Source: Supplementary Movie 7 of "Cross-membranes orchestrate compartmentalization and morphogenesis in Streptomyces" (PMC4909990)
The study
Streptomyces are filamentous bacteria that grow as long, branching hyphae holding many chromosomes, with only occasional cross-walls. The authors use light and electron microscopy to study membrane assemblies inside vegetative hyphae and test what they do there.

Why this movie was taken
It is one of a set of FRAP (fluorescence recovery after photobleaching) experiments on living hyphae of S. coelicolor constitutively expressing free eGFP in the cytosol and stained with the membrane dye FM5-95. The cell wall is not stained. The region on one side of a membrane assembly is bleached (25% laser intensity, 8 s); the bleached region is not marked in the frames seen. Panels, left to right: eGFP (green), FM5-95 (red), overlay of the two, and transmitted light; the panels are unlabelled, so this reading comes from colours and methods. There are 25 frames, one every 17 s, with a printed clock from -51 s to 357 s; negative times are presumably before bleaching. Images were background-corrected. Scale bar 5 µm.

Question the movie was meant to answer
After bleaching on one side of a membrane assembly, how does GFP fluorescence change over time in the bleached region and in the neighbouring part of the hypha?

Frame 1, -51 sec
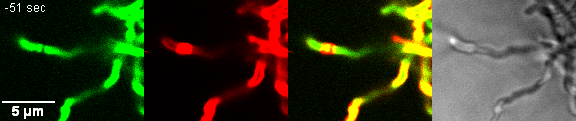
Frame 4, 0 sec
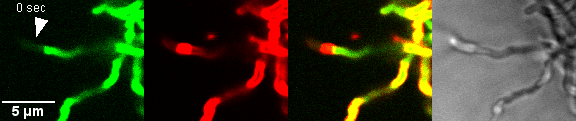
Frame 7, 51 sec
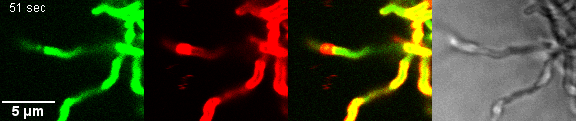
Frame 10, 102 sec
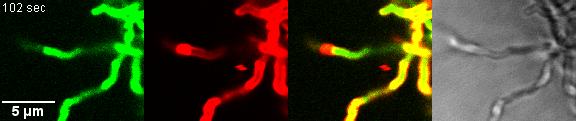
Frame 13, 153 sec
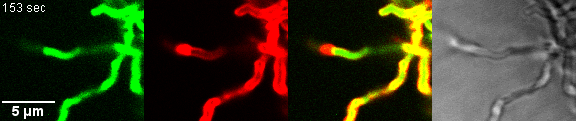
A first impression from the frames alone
A membrane assembly inside a vegetative hypha holds two unequal eGFP pools apart for almost six minutes. Seen: both sides are bright before bleaching. From 0 s a sharp eGFP step lies inside the assembly, and it persists to 357 s without sustained recovery of the outer segment. Known: free eGFP in bacterial cytosol crosses a few micrometres in seconds. Inference: the site is closed, or nearly so, to a 27 kDa protein, so a hypha with few cross-walls can still be functionally divided. Since a companion recording showed a permeable assembly, assemblies may exist in open and closed states. A hidden cross-wall, or closure triggered by the laser, is not excluded.

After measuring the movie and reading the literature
Membrane plug blocks GFP: the paper's own result
In one bacterial thread, a bleached end segment does not refill with green protein from its bright neighbour for six minutes because something inside a membrane-rich plug separates them, which is what the source paper itself reports and plots for this movie.

The tests that would settle what blocks GFP here, a wall stain of this hypha, a reciprocal bleach, gentle photoactivation and a z-stack, are not in the files. What follows concerns one assembly in one hypha.

Streptomyces hyphae are long tubes with few cross-walls, so free GFP should spread unless something stops it. Here the end segment beyond a large membrane-rich assembly was bleached. Outer GFP falls from about 200 to 22, rises once to 60 at 17 s, then declines to 12 at 357 s, while the inner segment stays near 180-213. The step lies inside the assembly, within 2 pixels, in 22 of 22 post-bleach frames. In Movie 6, the paper's permeable example, the bleached stretch recovers from 53 to 101, so lack of refilling is a meaningful result.

Several measurements limit it. The inner core is 81-98% clipped in the first 11 frames; an unsaturated rim shows no clear loss. Focus drifts strongly, but the most generous correction still leaves outer GFP at about 32, below 60. The early rise might be redistribution, photoswitching of GFP or a brief leak; Movies 6 and 8 could not decide. In Movie 8, of two borders that the paper marks impermeable and I could measure, one keeps its step to the end and one loses it as the site recovers, perhaps from its other, permeable side. The pools were equal before the bleach, contrary to the title's wording.

A GFP-poor band about 0.3 µm wide sits at the later step in 3 of 3 pre-bleach frames. This argues against a laser-made barrier, without proving a full seal.

Seen: no sustained refilling, and the earlier band. Inferred: a barrier already present. Untested: whether it is membrane alone or contains a wall. Fig. 2d shows a starting wall inside such a plug, and a later paper suspects that such assemblies are products of dying cells. The movie therefore supports closure at this site only; open and closed states rest on the paper's counts.

None of this is new. The source paper names Movie 7 as its impermeable example, plots both segments with the same early peak in Fig. 6b, counts 29% impermeable and 71% permeable among 91 experiments, tests wall-stained hyphae in Supplementary Fig. 4 and Movie 8, and proposes that permeable assemblies are not yet closed. A companion study reports similar barriers with viability stains. What remains is technical: clipping, focus drift and the pre-bleach band.

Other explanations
1. A wall, complete or emerging, inside this assembly: about 35%, not testable here. For: no wall stain; Fig. 2d shows starting cross-walls inside a plug; the paper says assemblies near a cross-wall blocked diffusion completely. Against: wall-free impermeable examples in Supp. Fig. 4.
2. Laser-induced closure: about 5%. Against: pre-bleach band in 3 of 3 frames. For: a thin band does not prove a complete seal.
3. Focus loss hiding refilling: below 5%. For: strong axial drift. Against: the most generous FM correction (about 32 against 60).
4. Assembly as a product of a dying or shrunken segment: about 15%. For: PMC5680176 saw such structures only with signs of shrinkage or lysis. Against: both sides held bright GFP before bleaching. Overlaps with the others, so these do not sum to 100%.
5. For the 0-17 s rise only: reversible eGFP photoswitching about 45%, redistribution within the segment (the paper's reading) about 35%, brief leak about 20%. All inference. Movies 6 and 8 also rise in the first interval and go on rising, so they cannot separate these.

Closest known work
PMC4909990 (opened): nearest and identical; same movie, same conclusion, open and closed cases counted. PMC4990651 (opened, passages): stain-impermeable barriers and cross-membranes without detectable peptidoglycan in young S. coelicolor; nucleic-acid stains rather than GFP FRAP. PMC5680176 (opened, passages): disputes that such structures occur in healthy hyphae. PMC4169462 (opened, passages): GFP photoswitching distorts FRAP. PMC8748795 (opened by word search, no match; abstract only): SepX and cross-walls. PMC7845620 (abstract only): communicating and non-communicating cells in Anabaena. Left as new: nothing biological; only technical notes on this movie.

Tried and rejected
Lateral drift, duplicated frames and focus loss as the source of the step. The clipped inner core as proof of no loss. The late outer decline as biology: confounded by focus and imaging bleaching. Deciding the 0-17 s rise by comparison with Movies 6 and 8: failed, both rise at once and keep rising. Using site B of Movie 8 as a second sealed border: not decisive, its step disappears by the end. A numerical permeability: not attempted on clipped, defocusing data.

